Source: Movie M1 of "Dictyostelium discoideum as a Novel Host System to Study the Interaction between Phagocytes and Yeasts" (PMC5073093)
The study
The authors co-cultivate the social amoeba Dictyostelium discoideum with harmless and pathogenic yeasts, and test which amoebal and fungal factors affect the outcome.

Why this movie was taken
It is one of three films, each pairing wild-type axenic amoebae (strain AX2) with a different Saccharomyces cerevisiae strain: a laboratory strain, a bloodstream isolate or a baker's yeast. From the file order this one should be the diploid laboratory strain w303a/α; no label in the supplied frames confirms the strain. Amoebae and yeast were mixed at about three yeast cells per amoeba in liquid medium without added sugar (AXoM), in a 24-well plate at 22°C. Single panel, transmitted light, 20x objective; no fluorescent marker or stain is described. One picture was taken per minute for 4–5 h, with playback set at 10 pictures per second; the file contains repeated frames. No clock or scale bar is visible in the supplied frames.

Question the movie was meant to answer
How do the amoebae and the yeast cells behave towards each other over a few hours in the same well?

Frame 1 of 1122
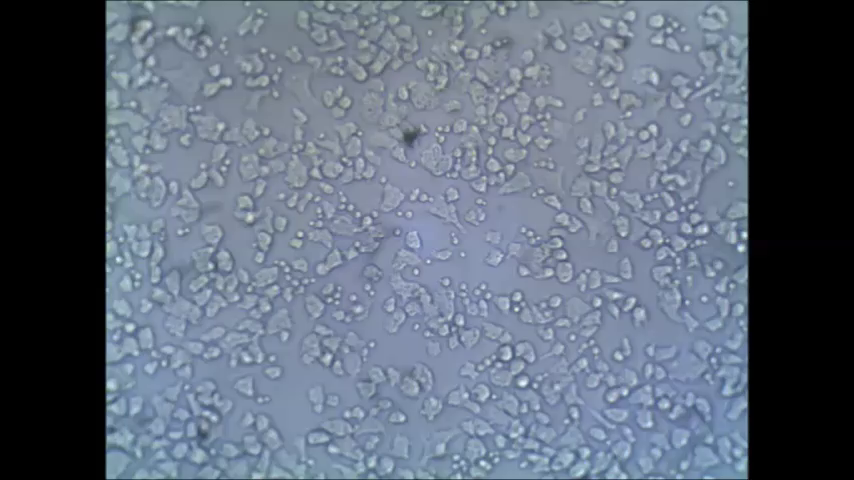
This well pairs a hunter with prey that cannot move. Dictyostelium amoebae crawl by pushing out actin-driven pseudopods, and other work shows that they feed on particles by closing an actin-rich cup around them, then acidifying the phagosome and digesting its contents. Budding yeast cannot swim or crawl, so a yeast cell meets an amoeba only when one crawls into it or when it is carried along. Its main defences are its stiff glucan, mannan and chitin wall and its ability to multiply by budding. The medium has no added sugar, which probably slows yeast growth, so the film mainly tests whether amoebae capture and retain yeast faster than the yeast replace themselves.

At the start, the amoebae form a crowded layer. Many are angular, elongated or drawn into points, as expected of attached, motile cells, and a few are very broad and thin, perhaps multinucleate giants, which axenic strains can produce. Yeast appear as small, round, bright bodies, single, paired or in short clusters, some paired ones probably mother and bud. Many lie free between amoebae, and others touch them. Free yeast do not clearly outnumber amoebae despite the three-to-one mix, so some may already be ingested, but uneven settling could also explain this, and one still frame cannot separate attached from engulfed yeast.

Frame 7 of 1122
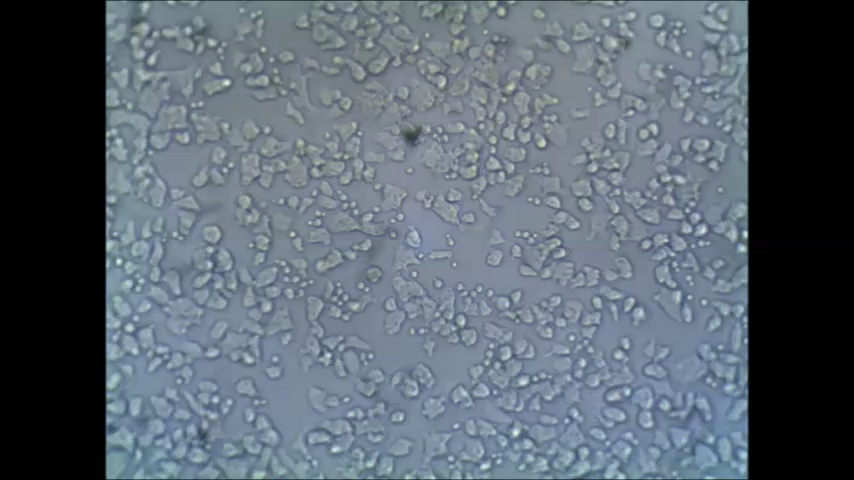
The amoebae are actively crawling and remodelling their edges, while the yeast mostly stay put, so at this stage contact depends on the hunter's movement. All of the change comes in a single step, probably one real one-minute interval because the file repeats pictures. In that step, many amoebae change outline or shift by up to about a cell length. Near the centre, one with a long drawn-out tail becomes broader as the tail shortens. This fits actin polymerisation pushing out new pseudopods while myosin II contracts the rear, as known from other Dictyostelium work.

Small yeast groups among the central amoebae keep nearly the same places. A few yeast shift slightly, probably nudged by neighbouring amoebae or carried by fluid. Several amoebae touch yeast, but I cannot follow any yeast from free to enclosed, and a minute between pictures could hide a quick uptake. Nor is any new bud evident, which is expected over so short a time.

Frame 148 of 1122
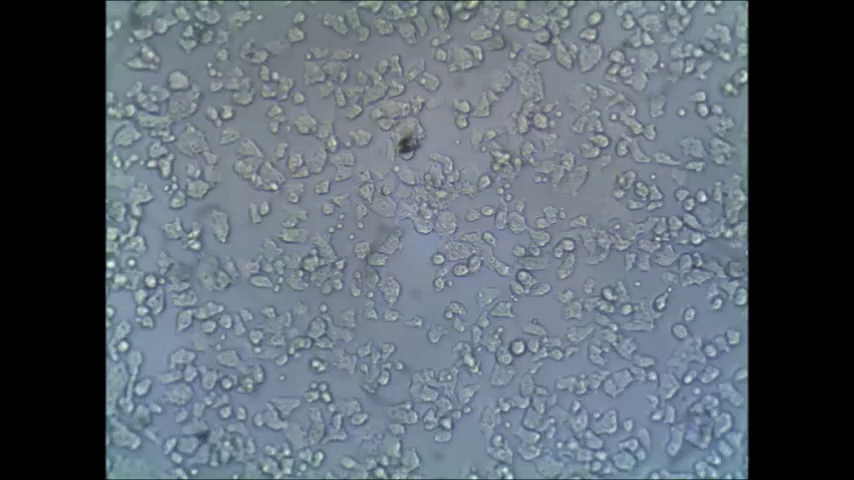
The amoebae are taking hold of individual yeast, but the shared pool of free yeast does not clearly shrink. Over nearly 40 real minutes, a yeast pair below and left of the centre is reached by an amoeba; within about three minutes the larger partner is a bright corner of that cell and travels with it. Near the centre, an amoeba closes on a short row of yeast, and a minute or two later its rear holds a rounded body where a free one had been. These sequences are what phagocytosis should look like at one picture a minute: contact, capture at the edge, then carriage inside the outline. The cup itself is too fast and too fine to resolve, so firm attachment remains possible.

Elsewhere near the centre, amoebae crowd among a yeast group and then sit beside cleared ground, but other free yeast drift into or appear on neighbouring ground. Across the whole field their visibility rises and falls with focus, without a steady loss. The crowding may be chance contact and adhesion, or attraction to yeast products. The amoebae remain spread and motile, with no obvious yeast outgrowth.

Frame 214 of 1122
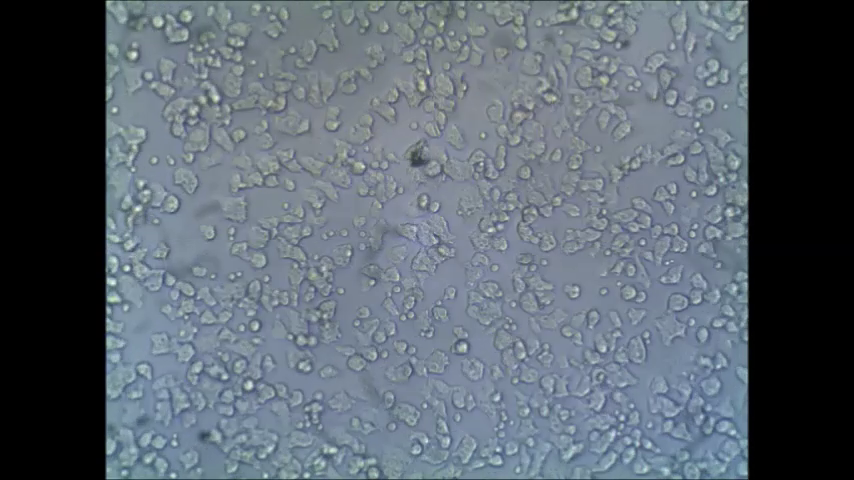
The amoebae keep searching, and contact with yeast sometimes ends in probable uptake and sometimes does not. Over roughly a quarter of an hour, one sequence above and slightly left of the centre is clear: an amoeba reaches a single free yeast, carries it as a bright body on its advancing tip, then brings it within its own rounded front about three minutes after contact. A minute later its outline is smooth and no yeast remains outside at that spot. This is the timing expected of phagocytosis, although the closing cup is not resolved.

The central patch of amoebae loosens, and its members spread onto the ground that had looked cleared. The crowding was therefore temporary, which fits chance encounters and weak adhesion better than lasting attraction or starvation-induced aggregation.

Free yeast remain common as singles, pairs and small clusters, about as many as at the start of the film. Left of the centre, a few stay in much the same area while amoebae repeatedly pass close by. Paired cells may be harder to enclose: in other work, Dictyostelium cups often stall at the neck of a budded yeast, and the particle may be released (PMC3022777). Missed contacts, release, drift or budding could all maintain the free pool. I see no definite expulsion.

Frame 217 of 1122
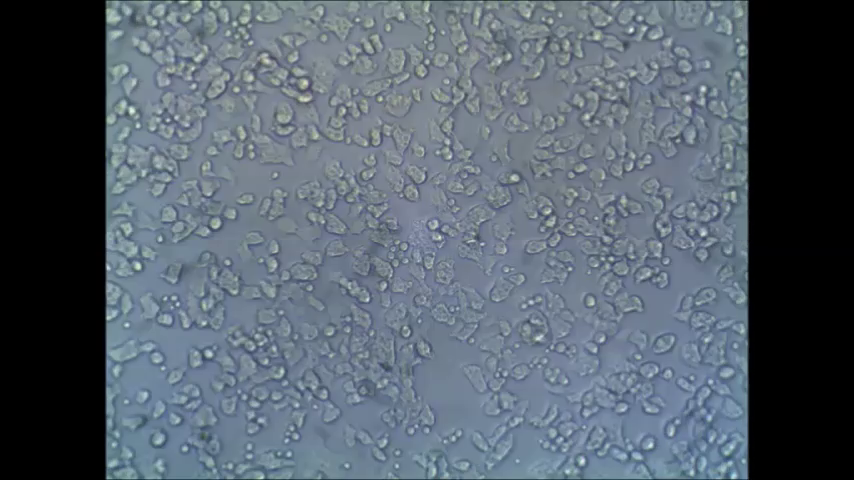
The two populations did not rearrange themselves: the view has moved to a neighbouring, slightly overlapping part of the same layer. Almost every amoeba and yeast changes place at once, but the strip along the upper edge now holds the same row of yeast, yeast group and amoebae that lay along the lower edge just before, with only about one minute's worth of shape change. So the well and the clock are continuous, at close to one hour into the film, and uptake, budding or migration cannot be read from this jump outside that narrow strip.

The amoebae now in view are in a similar state: most are spread, angular or elongated, without the head-to-tail streams of starvation-induced aggregation. Free yeast persist as singles and small clusters, some touching amoebae. One large amoeba right of centre holds or carries several rounded bodies, possibly ingested yeast. Comparisons with my earlier notes no longer follow the same cells, although both fields belong to one population.

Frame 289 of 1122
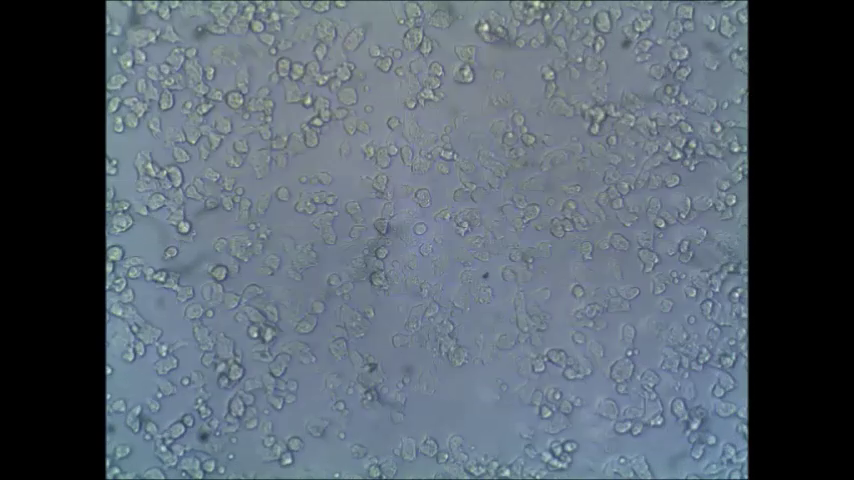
The amoebae stay motile among a free yeast pool that holds about level. Over what should be 15 to 20 minutes, small round yeast between them remain about as numerous until the last couple of minutes, when softer focus hides some of them; the late scarcity is therefore not evidence of killing. Left of and above the centre, a few yeast are shifted gradually into a short row beside amoebae over about a quarter of an hour. Contact or fluid motion can thus move yeast without their being eaten. Several other amoebae hold or touch rounded bodies, consistent with phagosomes, but none here can be followed to closure.

The hunters disperse and regroup within minutes without forming streams. Right of the centre, a very broad amoeba draws out into a long shape, as expected when actin-driven protrusion and myosin-based contraction work at opposite ends. The compact group of rounded bodies I noted on one large amoeba soon loses its form, so some may have been attached rather than ingested. The yeast show no outgrowth, which fits slow budding in sugar-free medium, balanced or not by uptake.

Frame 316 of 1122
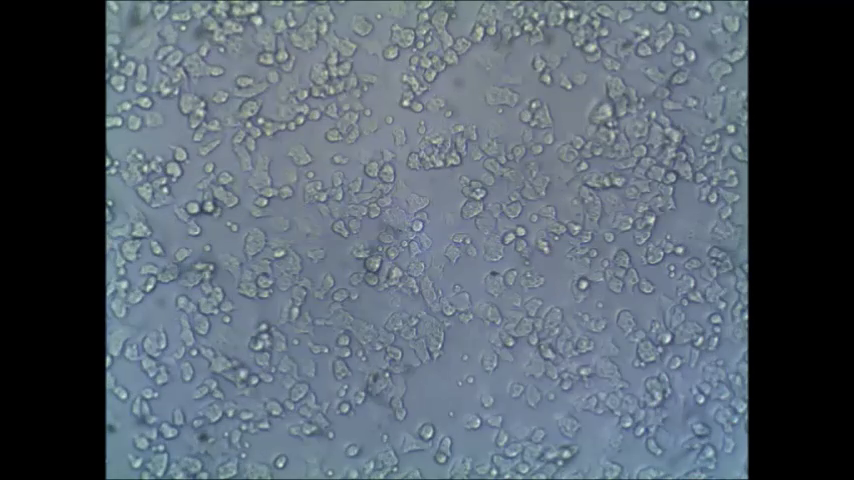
The amoebae keep making and breaking contacts, and many free yeast still escape uptake. Over roughly six or seven minutes, small round yeast remain visible as singles and pairs across the field. At the left, one small pair stays in nearly the same open gap while amoebae change shape around it. Focus sharpens through this interval, so small cells that become easier to see need not be new ones.

Above the centre, a compact patch of rounded bodies forms and persists over several pictures. It could be a broad amoeba loaded with yeast, or amoebae and yeast stuck together; I see no membrane that settles it. Rounded cells also line up at the upper left, but most amoebae around them remain spread and unaligned, so this is probably local adhesion rather than starvation streaming. Rounding may reflect weaker attachment or preparation for division. I cannot follow any cup to closure, nor any bud growing.

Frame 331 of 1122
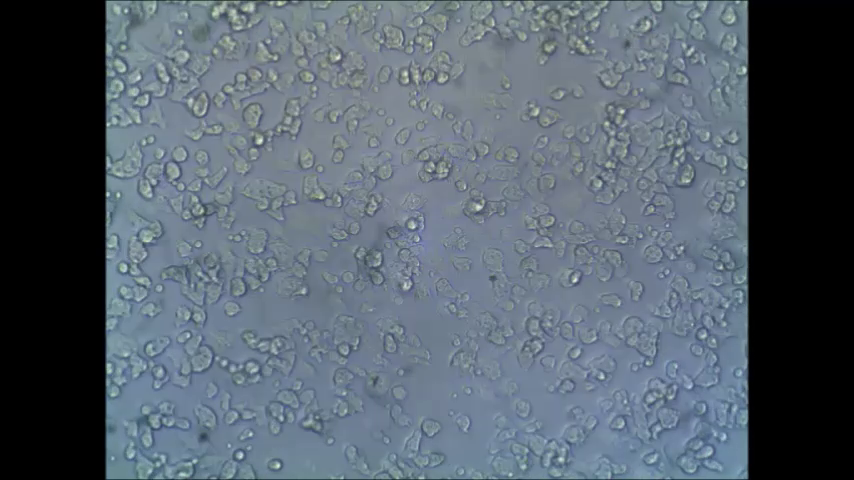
The amoebae's groupings turn over within minutes, so sticking together is still brief and local. Over what is probably only three or four real minutes, the compact patch above the centre breaks its outline, narrows, then gathers into a smaller, brighter knot bordered by amoebae. This makes a stable giant packed with yeast less likely and favours amoebae, perhaps with yeast, adhering to one another. The row of rounded cells at the upper left also loosens, further weakening any reading of streaming.

Below the centre, a broad, thin sheet becomes ragged and its ground opens up. It could be overlapping amoebae crawling apart or a large amoeba reshaping or dividing; I cannot trace the membranes. Beside it, a bright round cell at the centre stays nearly fixed while its neighbours change shape, so local anchorage varies.

Free yeast persist as singles and small groups. Neither a completed uptake nor a growing bud is visible.

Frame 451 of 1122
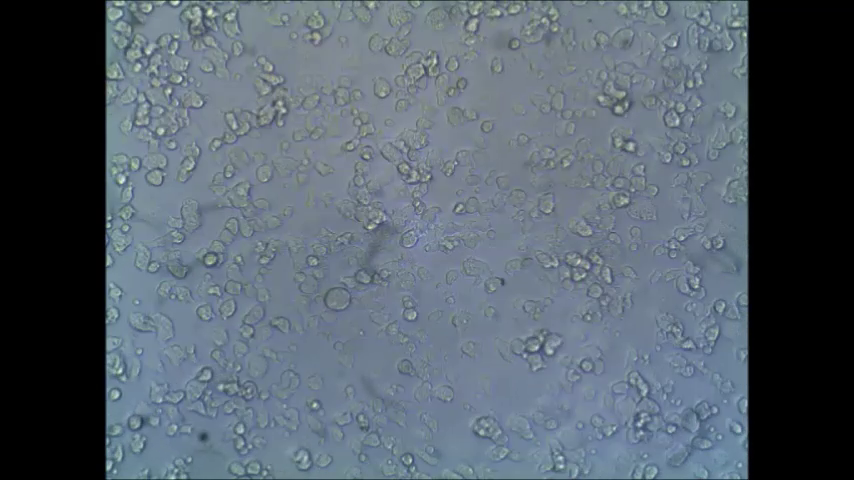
Some amoebae now hold together longer, though most keep crawling independently and many yeast stay free. Over probably about half an hour, a knot of cells forms at the upper left and stays in nearly the same area for roughly the last 15 minutes, its outline changing as members shift. My earlier view that groupings turn over within minutes therefore does not fit every group. A tight cluster of rounded cells below and right of centre also persists over the last several minutes. Cell-cell adhesion is a likely cause, perhaps helped by yeast caught between amoebae; developmental aggregation is less likely, because no streams feed the knots.

Left of and below the centre, one very broad, thin amoeba rounds up. In about six minutes it draws in its spread, ruffled edge, becomes a thick pear still tethered to a chain of neighbours, lets go, and ends as a large, smooth sphere clearly wider than its neighbours. Axenic Dictyostelium can produce such multinucleate giants, and rounding of this kind fits loss of attachment before division, though stress could do the same.

Small yeast remain as singles and pairs, with neither clear depletion nor outgrowth. Uptake and budding may balance, or both may be slow; I see no cup close.

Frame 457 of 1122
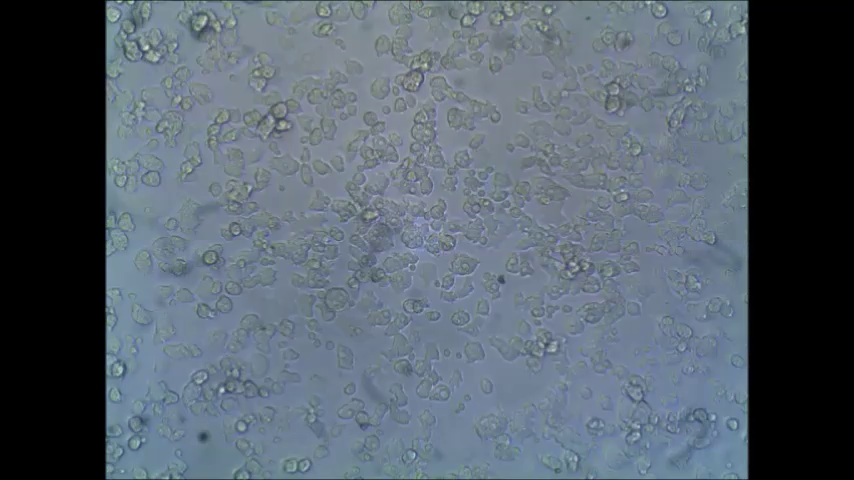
The amoebae keep crawling over what are probably two real minutes, and their adhesive knots outlast the shape changes of individual members. The knot at the upper left holds its place, and the cluster below and right of centre also persists, though it becomes more compact. The looser group above that cluster draws in and partly disperses. This fits contacts that hold while actin-driven edges pull on them.

Many spread amoebae appear more distinctly around the centre in the second step, but focus has probably shifted toward the floor of the well, so this is not an influx of cells. Several central amoebae now show rounded internal bodies, which could be yeast in phagosomes or the amoebae's own vacuoles or nuclei; none can be traced to an uptake. The large round cell stays put and keeps its round outline, but its edge is less even and its interior looks textured. Having rounded up from a giant, spread amoeba, it may be preparing to divide, or it may be about to respread; focus could also add to the texture. Small free yeast remain among the amoebae.

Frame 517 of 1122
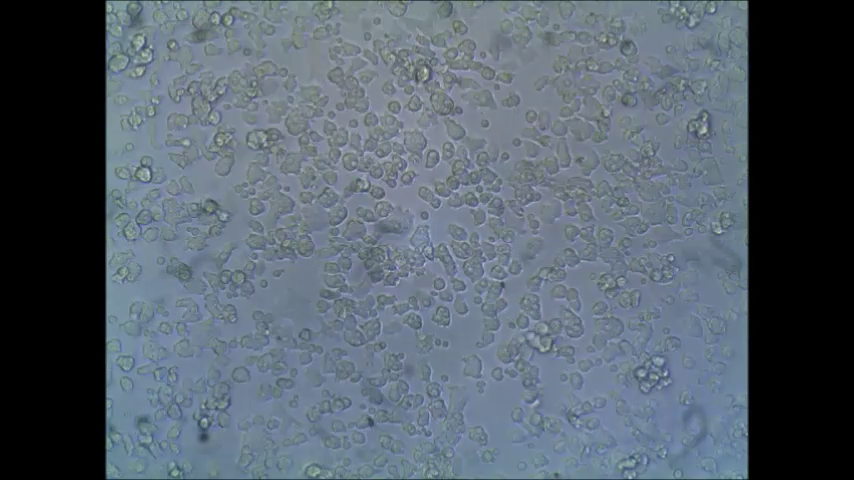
The giant round amoeba left of and below the centre apparently breaks up into several smaller cells, while adhesive knots hold other amoebae together. Within about two minutes the single sphere gives way to three or four bright, rounded lobes, then to a rosette of roughly six bodies, and over the following minutes separate small amoebae spread and move apart from that spot. This is what cytokinesis of a multinucleate giant should look like: in other work, unilateral furrows rich in myosin II and cortexillin cut such Dictyostelium cells into several pieces (PMC9016623). I see no furrows or nuclei, and neighbours crowding over the sphere could mimic part of the sequence, so division is likely rather than proven.

Over the whole quarter of an hour, the knot in the upper left stays in nearly the same area, although its outline changes. Below and right of centre a cluster also remains, and further toward the lower right a looser group packs into a rosette by the end. No streams feed these knots, so local cell-cell adhesion, perhaps with yeast trapped inside, still fits better than developmental aggregation. Central amoebae look more sharply bordered late on because focus changes, which is not evidence of recruitment. Free yeast persist between the amoebae, with no traceable uptake or budding.

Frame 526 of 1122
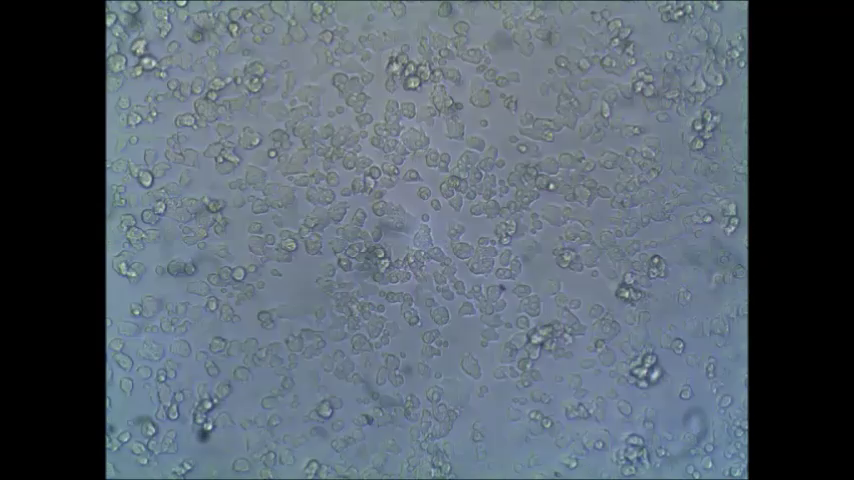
The adhesive knots are being reworked from within: in probably only two real minutes, they hold their places but change shape as members pull, round up or spread. The rosette toward the lower right tightens into a more irregular clump, while the cluster below and right of centre loosens into a longer, ragged group. Above the centre, several rounded bodies now sit where there had been a smaller knot among elongated amoebae. This fits neighbours crawling in and sticking, though members climbing over one another could look the same. Again, no stream feeds it.

Just below the centre, one small round cell, probably a yeast, stays free and almost stationary while the amoebae around it change outline. Further down, an amoeba comes up against a free pair of yeast, and by the end only one remains distinct. The other may be hidden, attached or engulfed; no closing cup is visible, so this is an encounter rather than a proven meal. Other yeast remain free, with no clear budding.

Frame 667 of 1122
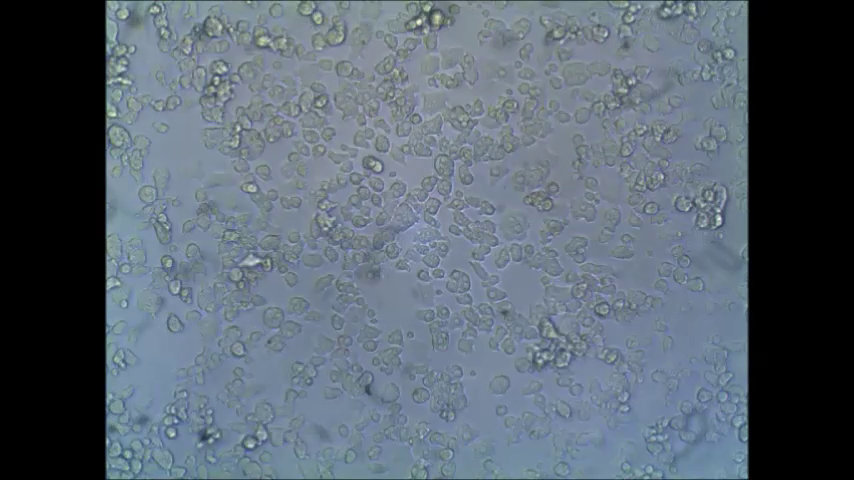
The amoebae's adhesive knots now differ in how long they last: one persists while others break up or form elsewhere. Over probably about 35 minutes, the clump below and right of centre stays in nearly the same area, though its outline keeps changing. The rosette toward the lower right, which I had seen tighten, is no longer distinct by the end, and neither is the knot just below and left of centre. Meanwhile, compact groups appear at the upper left and right margin. With no streams feeding them, this fits contacts made and broken by crawling cells better than development; nutrients other than sugar may still delay starvation.

Left of and above the centre, a rounded cell holds a sharply bright body against or inside its edge, consistent with a yeast in a phagosome, but an overlapping cell could look the same. Central amoebae repeatedly sharpen and fade with focus, so their apparent crowding is not recruitment. Some small, free yeast remain, without obvious outgrowth, but focus prevents a fair count.

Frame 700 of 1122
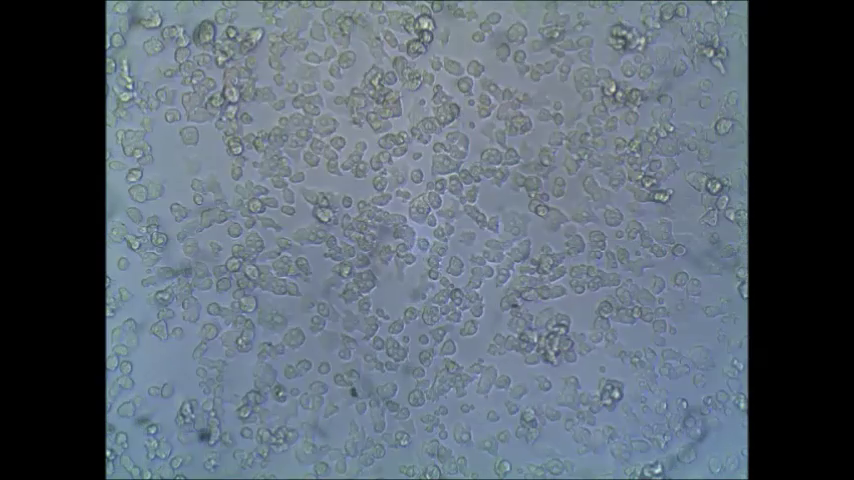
The amoebae keep trading partners while one adhesive knot lasts. Over probably eight or so real minutes, the clump below and right of centre stays in place as its members shift and its outline tightens. The compact group at the right margin comes apart within the first few minutes, leaving a rounded cell and looser neighbours. By the end, small knots are distinct at the upper right and below the long-lived clump. With no streams feeding these groups, lasting contacts probably depend on local adhesion outweighing the pull of crawling members, perhaps with yeast caught between them.

The rounded cell left of and above the centre that seemed to hold a bright body loses that brightness and becomes a dark-rimmed round cell, then can no longer be followed. Focus moves toward the floor at the same time, so my phagosome reading remains unproven: neither uptake nor digestion can be inferred. A few small yeast-like bodies still lie free, without visible outgrowth.

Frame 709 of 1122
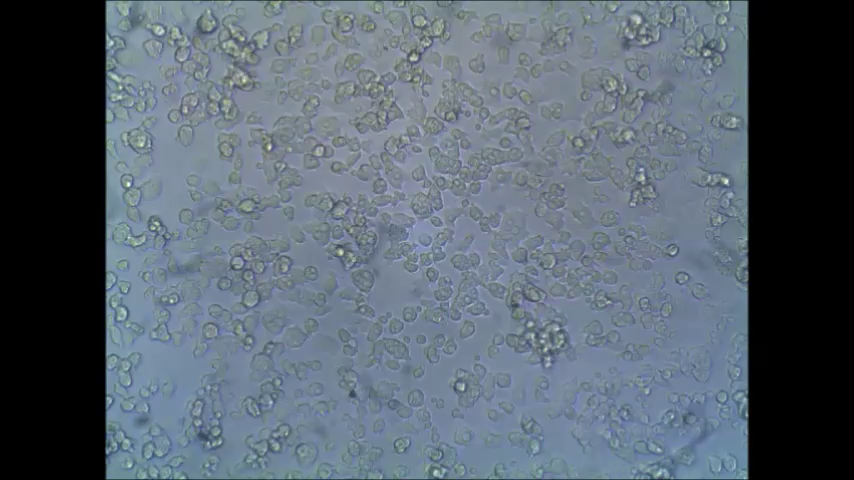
The amoebae are pulling some loose groups together while others come apart, all in probably three real minutes. Left of the centre, spread cells beside the open ground gather into a taller, tighter clump, as expected if adhesion holds while myosin II contracts the cells. A compact knot also forms right of the centre. The long-lived clump below and right of centre stays in place but packs into a cluster of bright, rounded bodies, and the upper-right knot persists. The small knot below that clump breaks up, so newer contacts still fail readily. Focus has probably risen a little, which exaggerates the brightness of these piles but not the rearranged outlines.

Below the centre, where a ragged sheet of amoebae lay, a rounded group now holds one very bright body. It could be a yeast in a phagosome or wedged between amoebae, or a rounded amoeba on top; no uptake was visible. A few small, yeast-like cells nearby remain free.

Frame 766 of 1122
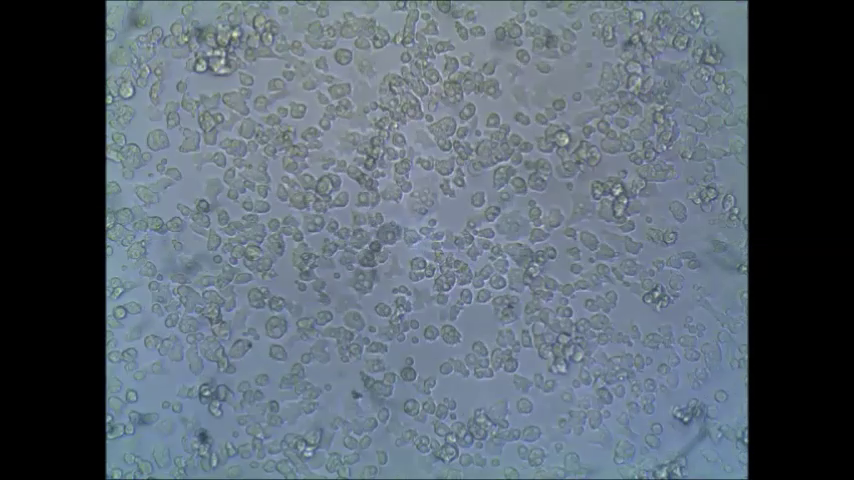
Even the amoebae's most durable knot is losing cohesion, while new groups assemble elsewhere from crawling cells. Over probably about a quarter of an hour, the long-lived clump below and right of centre loses its tight, bright packing and becomes a smaller, looser group in nearly the same area. The upper-right knot also opens up. At the upper left, cells gather into a compact pile in the second half, whereas a small pile above and left of centre lasts only minutes. Focus changes exaggerate these differences, but the altered groupings are real. This turnover, without streams, probably reflects adhesion competing with the pull of crawling.

Close to the centre, one broad, thin amoeba stays almost in place and carries about eight pale rounded bodies within its outline throughout, while the outline itself spreads, tapers and rounds. Each body resembles the single pale spot, probably the nucleus, seen in many smaller neighbours, whereas free yeast look dark in the same focus. A multinucleate giant is therefore likelier than a cell stuffed with yeast, although vacuoles remain possible.

The bright body below the centre soon ceases to be distinct, so it gives no support for uptake. Small yeast-like cells remain free, without evident outgrowth.

